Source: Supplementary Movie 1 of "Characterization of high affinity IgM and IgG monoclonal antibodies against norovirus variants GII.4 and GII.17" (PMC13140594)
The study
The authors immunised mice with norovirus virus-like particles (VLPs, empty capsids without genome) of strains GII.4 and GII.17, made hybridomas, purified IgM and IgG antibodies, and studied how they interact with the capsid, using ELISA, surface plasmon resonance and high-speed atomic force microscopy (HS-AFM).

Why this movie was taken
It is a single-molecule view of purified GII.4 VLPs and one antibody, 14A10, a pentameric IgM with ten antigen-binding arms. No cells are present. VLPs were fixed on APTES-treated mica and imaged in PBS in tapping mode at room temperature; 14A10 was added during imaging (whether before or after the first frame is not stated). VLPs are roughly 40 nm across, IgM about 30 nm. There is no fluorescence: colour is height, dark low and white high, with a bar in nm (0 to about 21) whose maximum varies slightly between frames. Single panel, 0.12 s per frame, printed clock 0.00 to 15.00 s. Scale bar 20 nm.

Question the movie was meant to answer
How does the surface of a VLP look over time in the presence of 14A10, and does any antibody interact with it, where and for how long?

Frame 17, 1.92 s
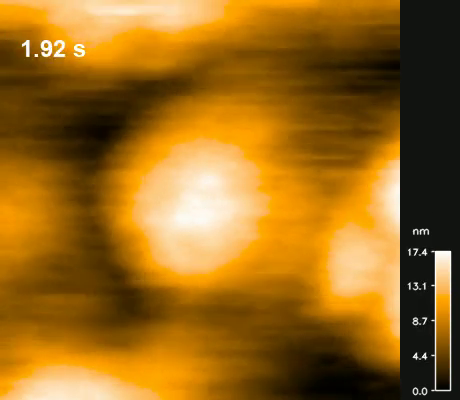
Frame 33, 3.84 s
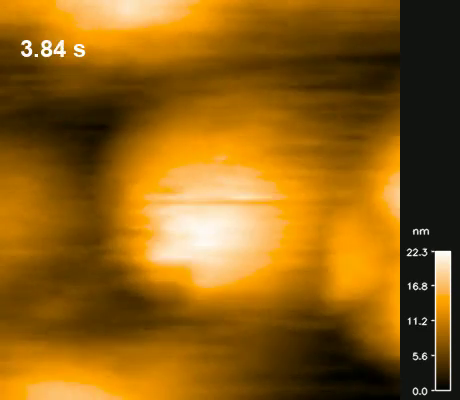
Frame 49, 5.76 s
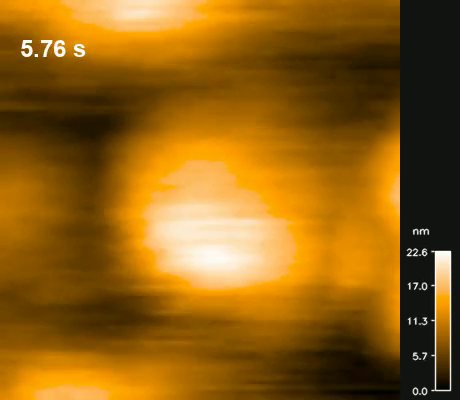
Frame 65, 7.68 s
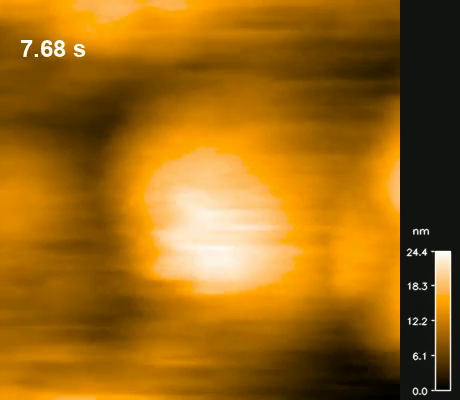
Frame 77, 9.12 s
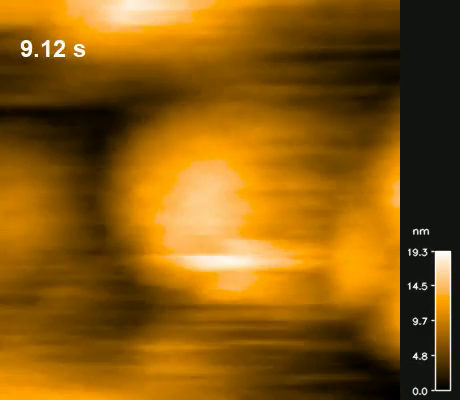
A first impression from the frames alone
The mobile molecule repeatedly shows a sharp straight edge on one side and a soft rounded edge on the other, suggesting that scanning helps place or displace it. Frames: in several separate episodes (0.36, 3.00, 6.00, 9.00, 11.04 s) the patch begins along a straight line parallel to the fast scan, always on its crown-facing side, and ends with a rounded border on the downhill side. A freely hopping IgM should jump at random phases of the slow scan and show cut edges on either side. Inference: the tip may sweep a loosely held antibody down the flank, or dislodge it there, once per frame, while the arms let it return between frames. Part of the low-flank preference would then be a balance between tethering and pushing, and the apparent dwell and release times would be force-dependent. The notes mention tip disturbance only case by case, not this shared polarity.

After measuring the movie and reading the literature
Antibody image is cut off on one side
In one movie of an antibody on a norovirus shell, the antibody's image is cut off along a scan line mostly on one side (26 of 32 strong cuts), which hints that the scanning tip causes some of its apparent jumps, although no test that could prove this was possible.

The tests that would settle the cause (reversed scan, retrace, other tapping force) cannot be run on this file, and I could not recover the scan direction. What follows is one VLP in one recording.

What is seen. The mobile material is often imaged as a fragment with a straight border along the fast scan. After converting colour to height, aligning and subtracting the bare capsid, 26 of 32 strong cuts (3 nm high, 15 nm long) have material beginning below the line and 6 have it ending there; 17 frames show only the first kind and one only the second. Cuts cluster, so episodes are the fair unit: 8 of 9 lean the same way (p 0.015-0.039). In the five named frames the top border steps by 3.8-6.2 nm and the lower by 1.5-2.3 nm. Artificial cuts of both kinds are found about equally well. Stably bound frames give 2 strong cuts in 39, and late frames none.

What speaks against it. Without subtracting the bare capsid the count reverses to 17 v 31. The extra bottom edges lie mainly on the lower rim, where the capsid itself falls steeply; above it the raw count is 16 v 3. In averaged bound images the lower border is as steep as the upper, so only the cut frames are one-sided.

One correction. The straight side is the top of the image, not the crown-facing side. In frames 7, 9 and 23 it lies 9-12 nm beyond the crown centre, on the outer side. This favours the scan axis over capsid shape.

What is inferred. A molecule hopping at equilibrium should be cut equally often on both sides. A fixed side suggests that the tip displaces or places it. I put this at about 0.55. Neighbouring frames do not say which: extra material is present both before and after in 16 of 22 top-cut frames. That the tip pushes the antibody down the flank, or creates its flank preference, is not supported.

The paper reads the motion as sliding and does not discuss tip effects in the text, Figure 1 or supplement I read. Two of its snapshots are cut frames. Tracking steps touching cut frames are large (34 v 9.6 nm2), but other labile steps are as large, so no effect on the published diffusion is shown. Tip disturbance of bound proteins, raster distortion and scan-fixed pushing are known. Only this polarity for an antibody on a capsid is left as new.

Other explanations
1. Static geometry, about 0.2: a real upper cliff plus a lower border merging into the capsid rim. For: static step near y 223; the lower-rim count depends on reference subtraction. Against: that static step is about 1 nm v 3-6 nm in cut frames; cuts move between frames (y 227-261 in frames 93-96); at y<260 raw heights still give 16 v 3; frames 7, 9, 23 are cut on the outer side. It probably explains many weak 2 nm edges in frames 59-75.
2. Free hopping sampled line by line, about 0.15: explains that cuts exist and why the molecule is usually there before and after. The polarity would be chance; with 8 of 9 episodes (p 0.015-0.039) that is unlikely but not excluded.
3. Feedback or tip contamination, about 0.1: streaks and glitch frames 98-99 (corrupt bottom rows) show instability. Against: added height mostly confined to the VLP; late frames clean.
4. Drift or display scaling: unlikely, as frames were aligned and rescaled, and raw unaligned heights still show 16 v 3 at y<260.

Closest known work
Nearest: PMC7496922 (opened). HS-AFM tips disrupt streptavidin-biotin on DNA origami depending on line rate, and tip effects may alter apparent dynamics. Same: tip disturbs a bound protein. Differs: occupancy per frame; no edge polarity in the passages read; no antibody on a virus. Left as new: only the one-sided cut polarity, for one IgM on one VLP.
PMC7592071 (opened): raster asynchronicity makes images miss, duplicate, shrink or stretch molecules. Same: explains partial images. Differs: passive motion.
PMC10077026 (opened, passages): review of asynchronicity and disturbance by tip force. Same principle; no such case in the passages read.
PMC3045926 (opened) and PMC3148061 (opened): scan path and line spacing set the direction of pushed nanoparticles. Same: scan-fixed direction. Differs: rigid particles, deliberate manipulation.
PMC13140594: source paper; does not discuss it in what I read.

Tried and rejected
Slow-scan direction from line-offset continuity and strip drift: no answer. Scan-line pitch from row periodicity: ambiguous, so no line times. Removal v placement from neighbouring frames: 16 both, 2 before only, 2 after only, 2 neither. Widened cut line as sign of dragging: clear only in frames 4 and 93. Cuts as specific source of large tracking steps: other labile steps are as large. Raw heights without reference: 17 v 31, reversed by the capsid's own lower slope; 16 v 3 at y<260. 'Always crown-facing': contradicted by frames 7, 9, 23.

